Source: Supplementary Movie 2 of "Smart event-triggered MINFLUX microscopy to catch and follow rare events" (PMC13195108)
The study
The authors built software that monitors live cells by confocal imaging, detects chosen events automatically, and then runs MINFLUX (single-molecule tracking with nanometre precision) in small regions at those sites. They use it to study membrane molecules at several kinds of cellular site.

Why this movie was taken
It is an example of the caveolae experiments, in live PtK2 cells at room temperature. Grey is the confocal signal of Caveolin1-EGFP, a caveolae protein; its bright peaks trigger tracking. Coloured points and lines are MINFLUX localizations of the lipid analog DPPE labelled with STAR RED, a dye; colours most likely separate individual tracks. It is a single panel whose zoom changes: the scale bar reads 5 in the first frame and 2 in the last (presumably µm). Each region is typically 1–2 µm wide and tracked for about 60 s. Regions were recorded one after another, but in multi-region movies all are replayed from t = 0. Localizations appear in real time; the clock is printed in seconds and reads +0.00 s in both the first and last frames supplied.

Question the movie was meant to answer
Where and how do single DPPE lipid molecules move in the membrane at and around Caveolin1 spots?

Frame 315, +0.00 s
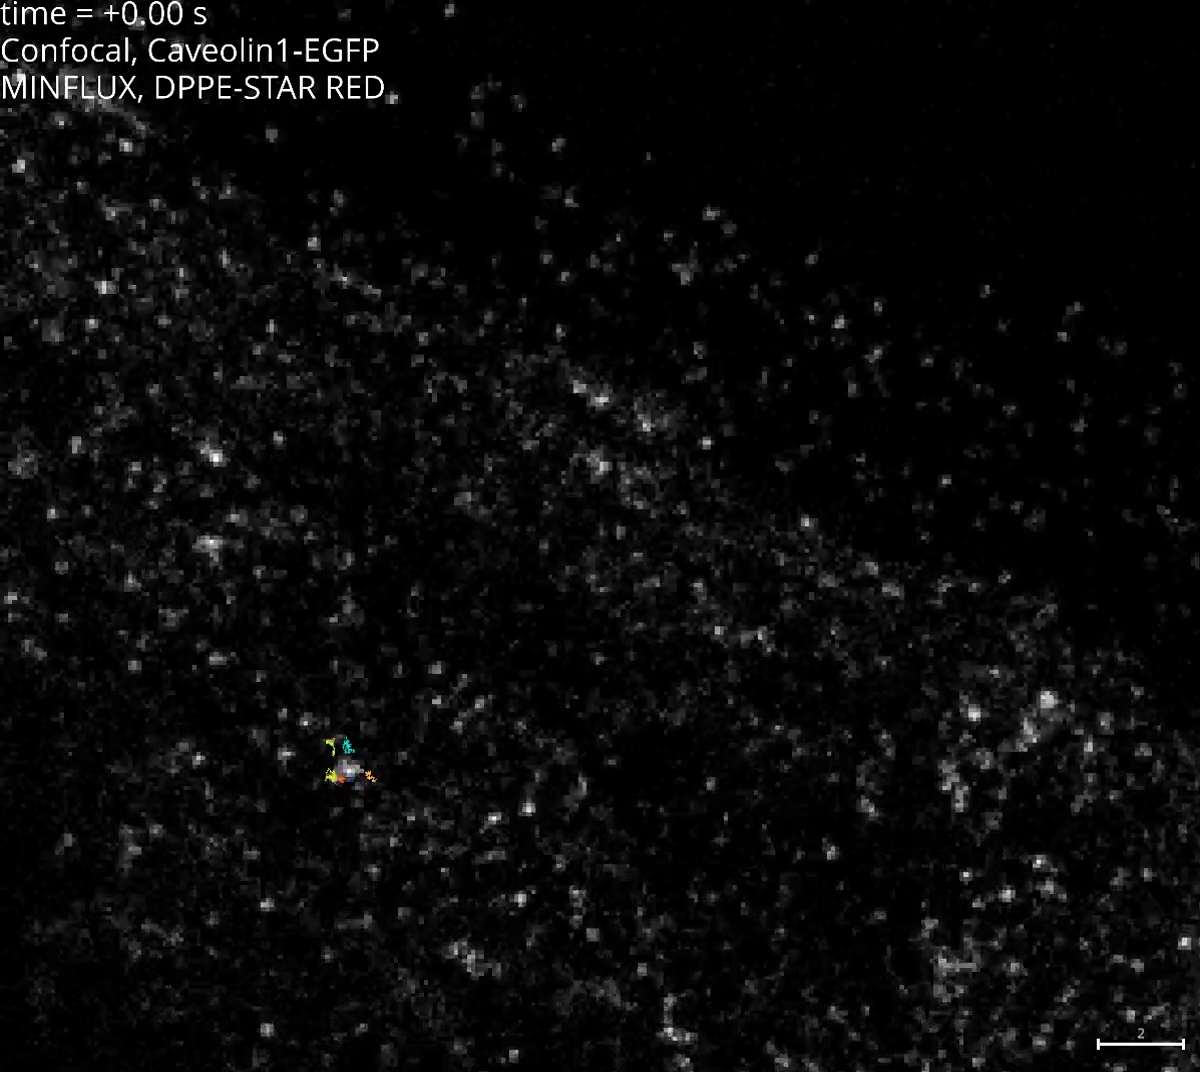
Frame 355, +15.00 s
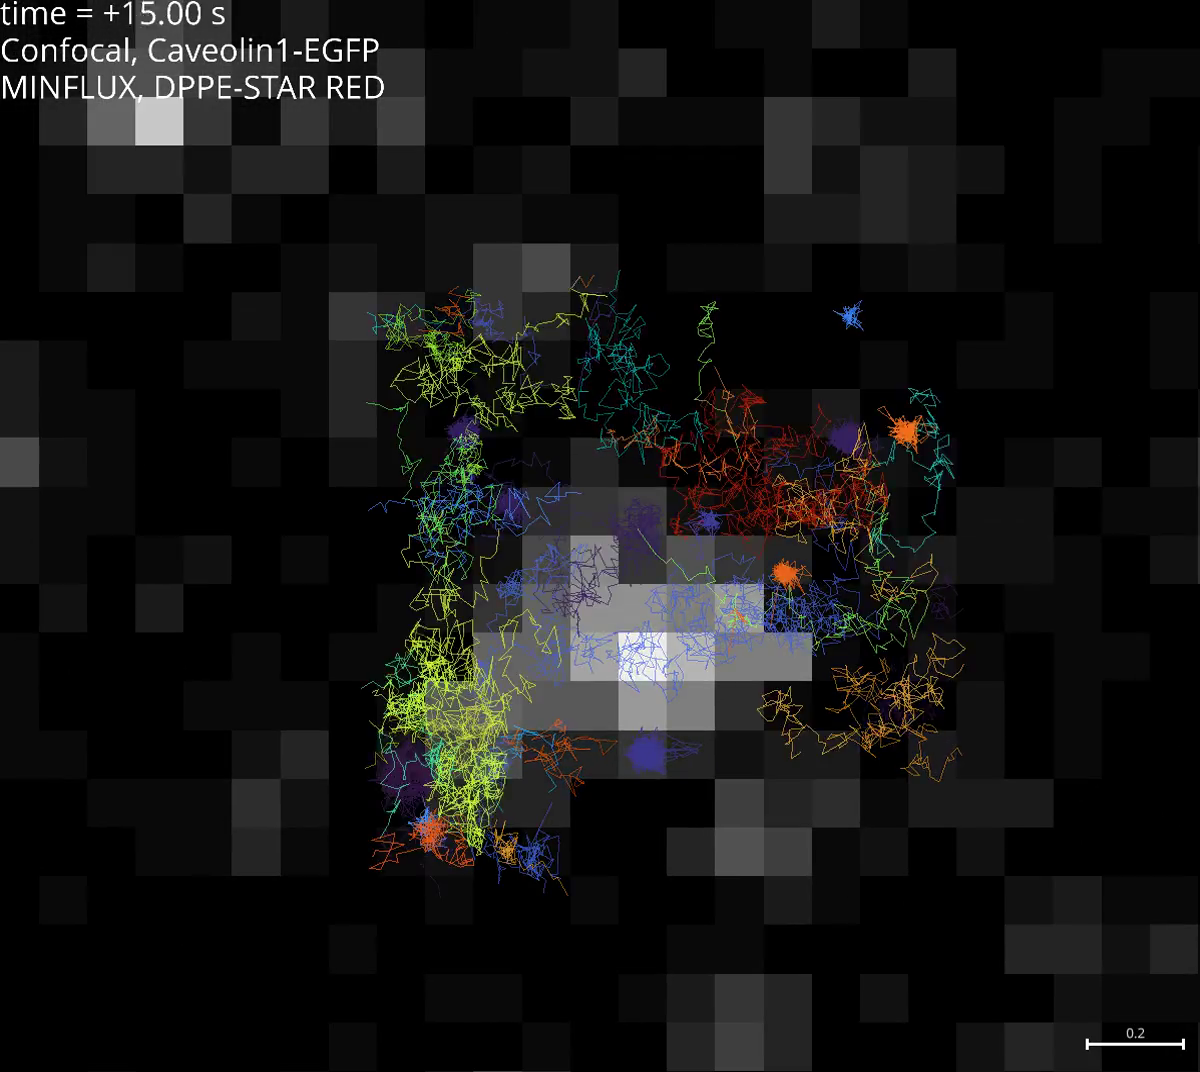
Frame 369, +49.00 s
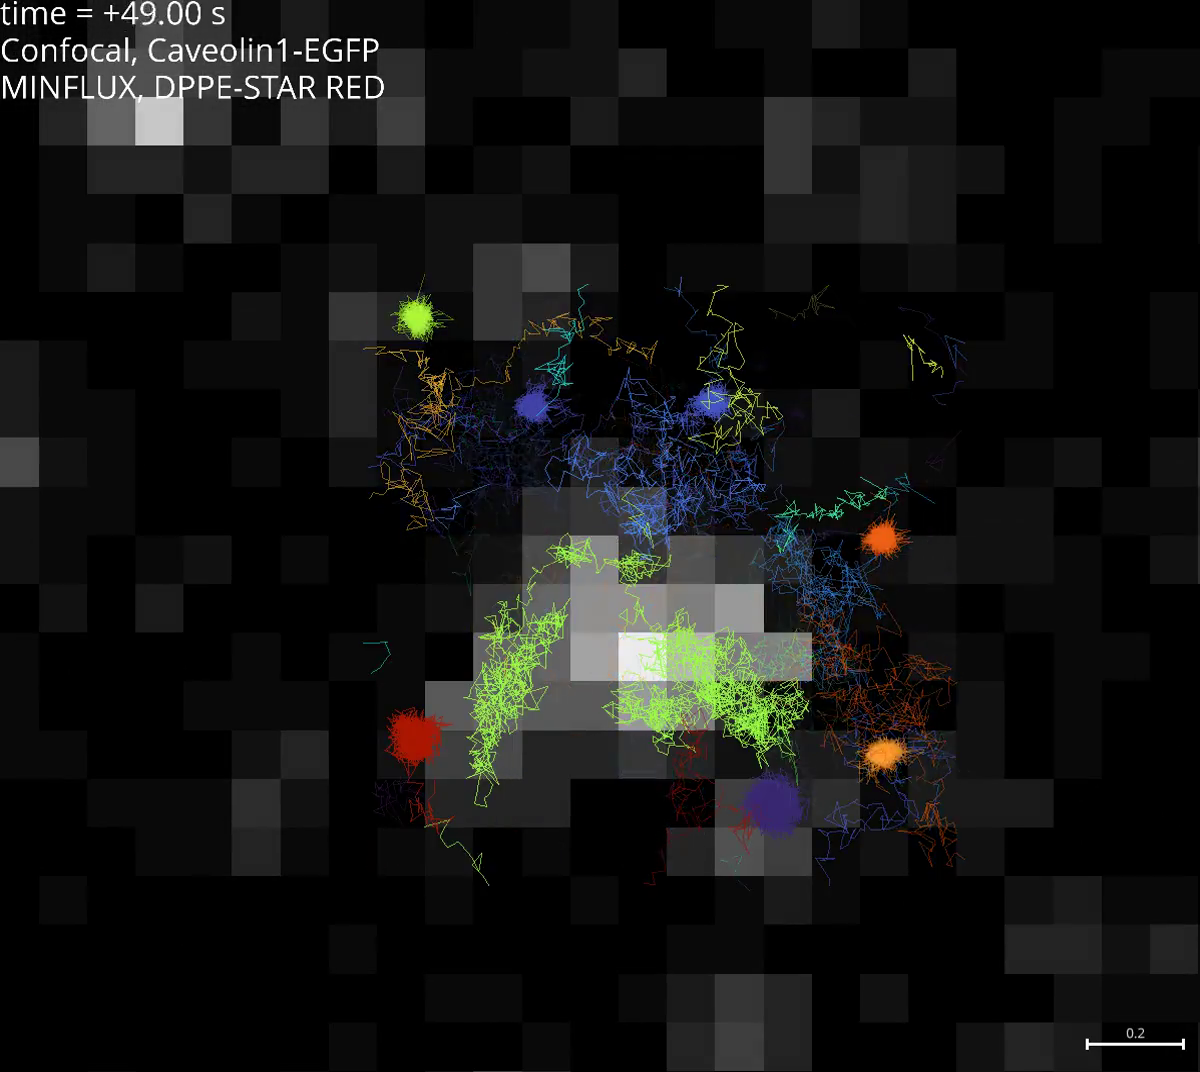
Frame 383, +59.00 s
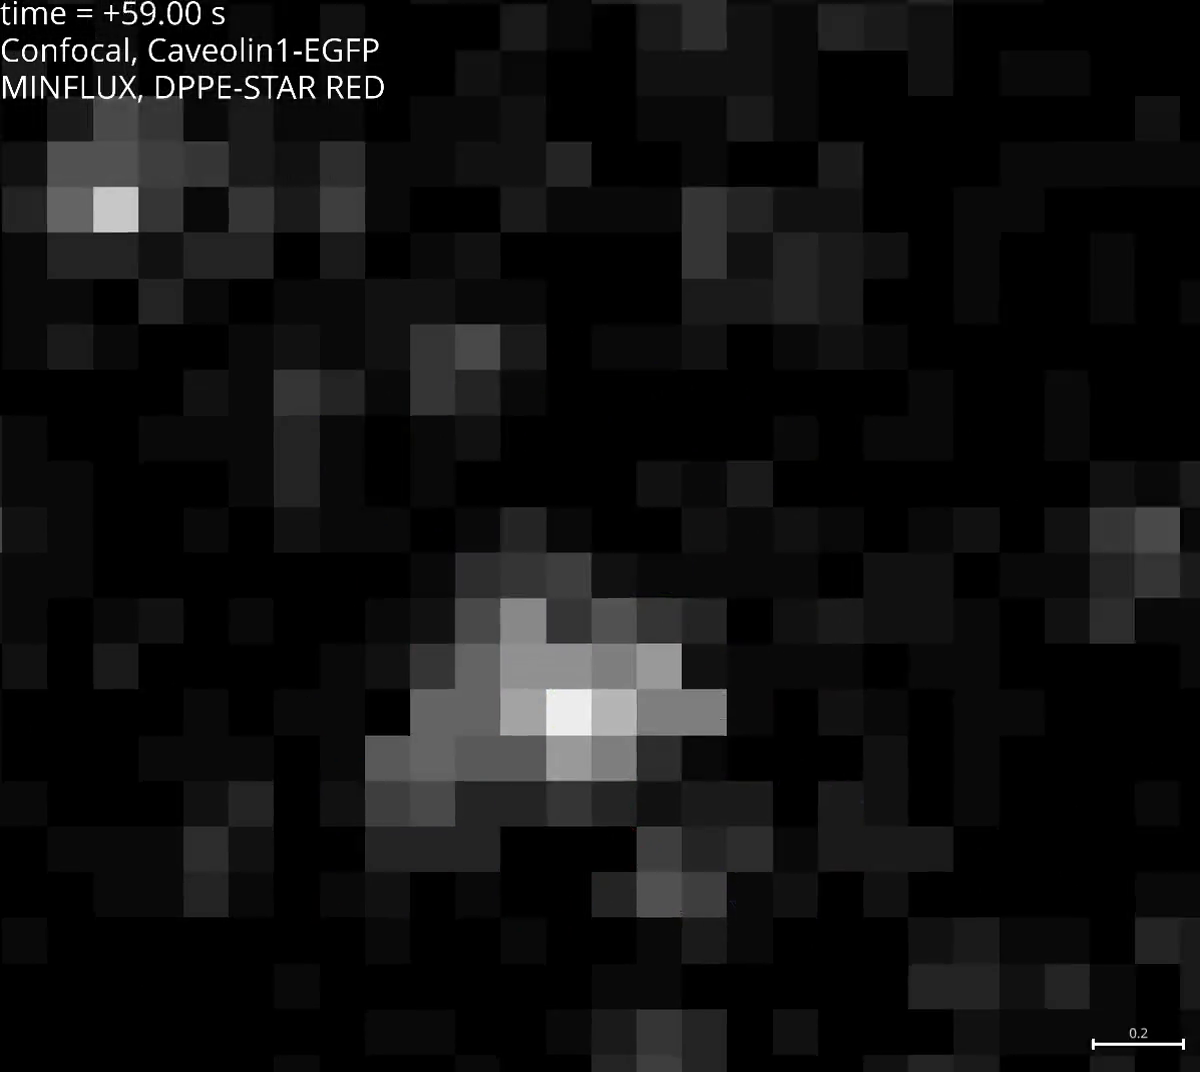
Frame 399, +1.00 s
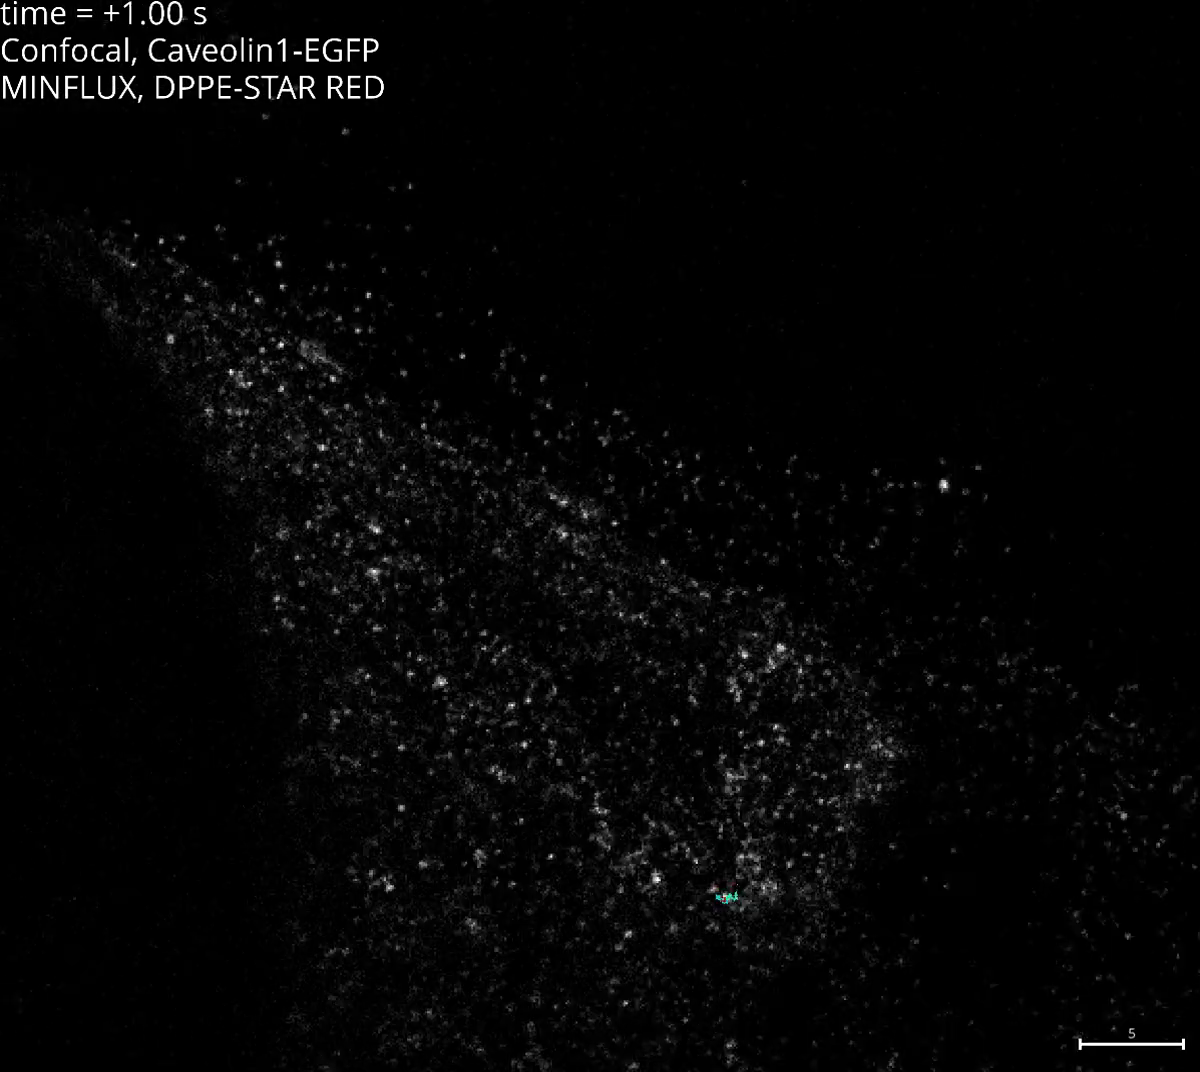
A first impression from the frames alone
Three differently coloured DPPE knots fall within about 60 nm on caveolin-rich membrane. Between 41 and 55 s successive tracks are arrested at nearly one place on the patch. Repeated capture by one fixed nanoscale structure is more telling than a single knot. The spread of the knots is comparable with the known width of a caveola (50–100 nm), so one caveola's pit or neck is a plausible trap. A clathrin pit or anchored protein under the confocal blur could do the same, and most knots in the movie do not lie on bright caveolin.

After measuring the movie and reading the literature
Three lipid stops lie close, perhaps by chance
At one of eight sites, three tracked lipid stretches paused about 50 nanometres apart near a caveolin patch within about 15 seconds, but pauses are so common here that chance can produce this, and across the eight sites pauses are not commoner near caveolin.

The tests that would settle this could not be run: molecule identities, DPPE movies without caveolae, and 3D caveolin are not supplied.

What is seen. At one of eight caveolin sites three DPPE tracks, in different colours, each contract into a compact knot: green by +41 s, red by +52 s, blue by +55 s. Their centres are 49, 54 and 54 nm apart. The observation stands, with one correction: these are three resolved places, not one. The lines leading in or out show moving lipids that pause, so they do not look like pieces of one immobile dye.

Does it mean a trap? Pauses are abundant: 164 at eight sites, 35 of them here. When each track's knots are moved together to random tracked pixels, a different-colour trio within 60 nm appears somewhere in 49% of trials, or 35% for round knots; at this site in 22% or 8.5%. Neighbouring pairs are as common as expected (18 v 18.6). Against this reading, uniform placement seldom gives the two trios seen (p 0.046; round knots 0.017), so pauses are not evenly spread. They follow the tracks, and the tracks could themselves follow local structure. In the sphingomyelin movie pairs exceed chance (4 v 0.47), from only 25 unchecked knots.

Is it about caveolae? Across the eight sites, 20 of 164 knots lie within 200 nm of the caveolin peak, against 22.3 expected from where tracks ran. Site 5 alone leans the other way, 8 of 35 against about 4.6. The overlay is uncertain: the caveolin peak sits below the window centre at 8 of 8 sites, by 33-225 nm, and the supplement admits shifts up to 100 nm. If the peak belongs at the window centre, the trio is 315-364 nm from it. The paper shows knots at random sites too (Supp Fig 10), DPPE confinement lowest near the caveola centre (Supp Fig 15f), and residence no longer at caveolae.

What is known. The authors describe stuck tracks of unknown source, filter them and map confined segments. Immobile blobs are a recognised MINFLUX artefact (PMC10704905), and phospholipid compartments are reported in this cell line (PMC12597221). What is left as new is only the co-location of three tracks' pauses at one site.

Verdict. The trio is real as drawn. Repeated capture by a caveola is not supported. Chance proximity of common pauses is the best reading (about 0.75, an inference). The cause of any pause is untested, and an unidentified local trap at this one site is not excluded.

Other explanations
1. One caveola pit or neck captures successive lipids: ~0.07. For: 50 nm spacing fits a 60-80 nm caveola; site 5 has 8 of 35 knots within 200 nm of the peak. Against: no whole-movie excess near caveolin, three resolved spots, another track crosses as open mesh, paper's DPPE residence is not longer at caveolae than at random sites (5.61 v 7.79 ms, p=0.110).
2. A local non-caveolar feature (actin, clathrin pit, adhesion, dye or membrane contact with glass): ~0.14. For: knots also at random sites; arrests are more clustered than uniform. Not testable with one label.
3. Re-acquisition of one molecule: ~0.03. Against: moving lead-ins and 50 nm separations; molecule identity is not displayed, so not excluded for red and blue, which appear within about 3 s.
4. Drift of one fixed trap: ~0.01. Would need ~50 nm jumps in different directions. Drift was not measured; the confocal background is a still image.
Registration: the caveolin peak lies below the tracked-window centre in 8/8 sites (33-225 nm, mean ~131; 213 nm at site 5), against -46 to +101 nm (mean ~47) in the sphingomyelin movie. The supplement reports shifts up to 100 nm, residual up to ~50 nm. Whether this overlay is corrected is unknown.

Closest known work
Nearest: PMC13195108 (source, opened): same lipid, cells and sites; reports DPPE confinement and stuck tracks at and away from caveolae. Left as new: only the co-location of three tracks' arrests at one site, which is not above chance across the movie.
PMC10704905 Blob-B-Gone (passages opened): dense isotropic MINFLUX blobs treated as artefactually immobilised particles; differs in quantum dots on supported bilayers, whereas here arrests interrupt moving tracks.
PMC12597221 (passages opened; numbers from its abstract): phospholipid analogue in PtK2 cells, 100-110 nm compartments, 8-10 ms; gold probe, abstract and passages read give no caveolin map.
PMC12618476 (passages opened): DPPE-PEG-STAR RED MINFLUX in model bilayers; tracking limits.
PMC4484492 (abstract only): actin-dependent phospholipid confinement.

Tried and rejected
Withdrawn: the 'one knot per track' p of 0.03 in my first report. That merge had no distance limit and dropped the green focal knot, so its site-5 result did not contain the observed triple; a check replaces it with rigid groups. A 150 nm2 core cut missed the blue knot (149 nm2) and failed its positive control; cuts of 60-130 recover it. A turquoise 'fourth knot' is a loose mesh. A check gave no output. In the sphingomyelin movie pairs exceed chance (4 v 0.47, p 0.0025): this runs against pure chance in that movie, but rests on 25 knots not checked by eye, some perhaps dense meshes.

